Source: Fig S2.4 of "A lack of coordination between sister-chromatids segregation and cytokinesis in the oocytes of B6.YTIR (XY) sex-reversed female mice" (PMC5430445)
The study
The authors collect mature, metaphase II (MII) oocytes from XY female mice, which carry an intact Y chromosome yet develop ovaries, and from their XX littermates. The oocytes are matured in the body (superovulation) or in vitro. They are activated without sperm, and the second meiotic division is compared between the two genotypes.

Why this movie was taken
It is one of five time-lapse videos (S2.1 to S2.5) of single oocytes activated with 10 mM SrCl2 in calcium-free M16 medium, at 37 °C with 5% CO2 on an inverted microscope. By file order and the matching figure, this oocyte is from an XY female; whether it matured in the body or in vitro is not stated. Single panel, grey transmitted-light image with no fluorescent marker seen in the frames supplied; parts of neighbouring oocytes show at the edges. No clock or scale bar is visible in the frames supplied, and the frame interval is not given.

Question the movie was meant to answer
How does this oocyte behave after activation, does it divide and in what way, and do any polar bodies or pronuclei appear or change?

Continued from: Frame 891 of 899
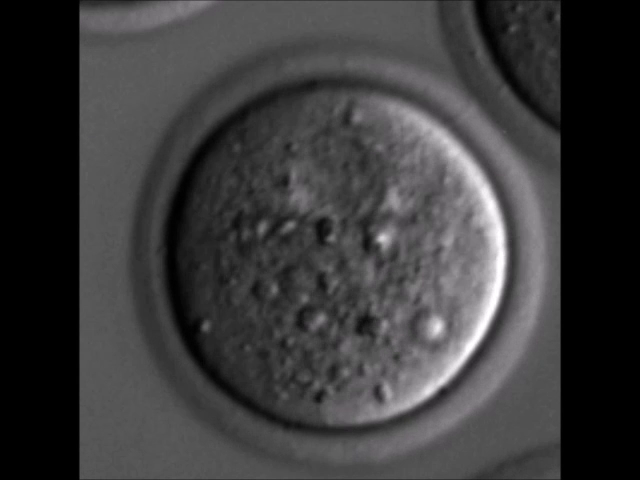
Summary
An MII egg waits with its spindle beneath an actin-rich cortex, held by Emi2's block on APC/C. Strontium normally triggers calcium oscillations that destroy Emi2, so chromatids separate, actomyosin pinches off a second polar body and a pronucleus forms. None of these molecules is labelled here. Times are frame numbers because the interval is unknown; the file holds 98 distinct images, each repeated for about nine frames.

The egg began undivided, with one flattened flank and vesicles clustered centrally and toward it. By frame 103 that flank had rounded and vesicles had moved toward it, a large inclusion by a tenth of the egg's diameter. A shallow cortical dip began by about frame 249, was deepest around frames 305 to 331, and was joined by a notch opposite it, framing a low cap. As this happened the cytoplasm reversed, from drifting toward the cap to drifting away from it. The dip relaxed by about frame 415 and the notch by about 479, leaving one cell. A smooth domain widened, then refilled with granules by frame 707. Vesicles kept spreading away from the cap until about frame 817. The egg probably left metaphase but failed cytokinesis; arrest is less likely but not excluded.

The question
The movie answers partly. The egg tried to divide asymmetrically and did not complete it: it was one round cell in frames 1, 121, 819 and 891, and its only division-like act was the shallow pair of indentations. In companion videos S2.1 and S2.3, of similar length and image number, a second polar body begins to emerge at about frames 220 and 280, so this egg acted within a similar span if the intervals match. I saw no second polar body separate, though one out of view is not excluded, and no pronucleus with a stable envelope and nucleoli. In S2.3 two smooth round bodies, probably nuclear structures, are clear by about frame 425. Here the smooth domain was temporary and the late dark mass broke up; only a small, smooth round body, present from about frame 781, is a weak candidate for a nucleus. A degenerating first polar body lying over the egg at the start was never confirmed. Whether chromatids separated is not answered. Earlier work found aberrant spindles and failed second division in XY oocytes matured in vitro, after fertilization [PMC3391287], which fits, but one egg cannot link this outcome to genotype.

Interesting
First, the furrow started and relaxed. In activated mouse eggs a one-sided furrow forms over the anaphase midzone before two-sided furrows cut off the cap [PMC3179692]; here it deepened by only about 1% of the egg's diameter. Actomyosin may have assembled without lasting support from the central spindle. I am fairly sure of the shape change and moderately sure it was a furrow. Imaging chromatin, microtubules and active RhoA or myosin II together, with XX eggs for comparison, would test this.

Second, the cytoplasm reversed with the furrow and did not return to a sustained flow toward the cap. Flow reversal accompanies anaphase furrowing in other mouse eggs [PMC8448345], but here the outward drift long outlasted the furrow and scattered the vesicles, perhaps because spindle-directed polarity was lost. I am fairly sure of the direction change, despite focus changes, but not of its cause. Labelling the spindle and F-actin, and inhibiting RhoA or Arp2/3, would test it.

Third, smooth round bodies appeared late, the largest about a tenth of the egg's diameter, and companion S2.2 shows two similar bodies from about frame 737 in an egg with no visible new polar body. They could be vacuoles, lipid droplets or small nuclei. I am least sure here, because focus could reveal existing bodies. A DNA dye and a nuclear-envelope marker would distinguish these.

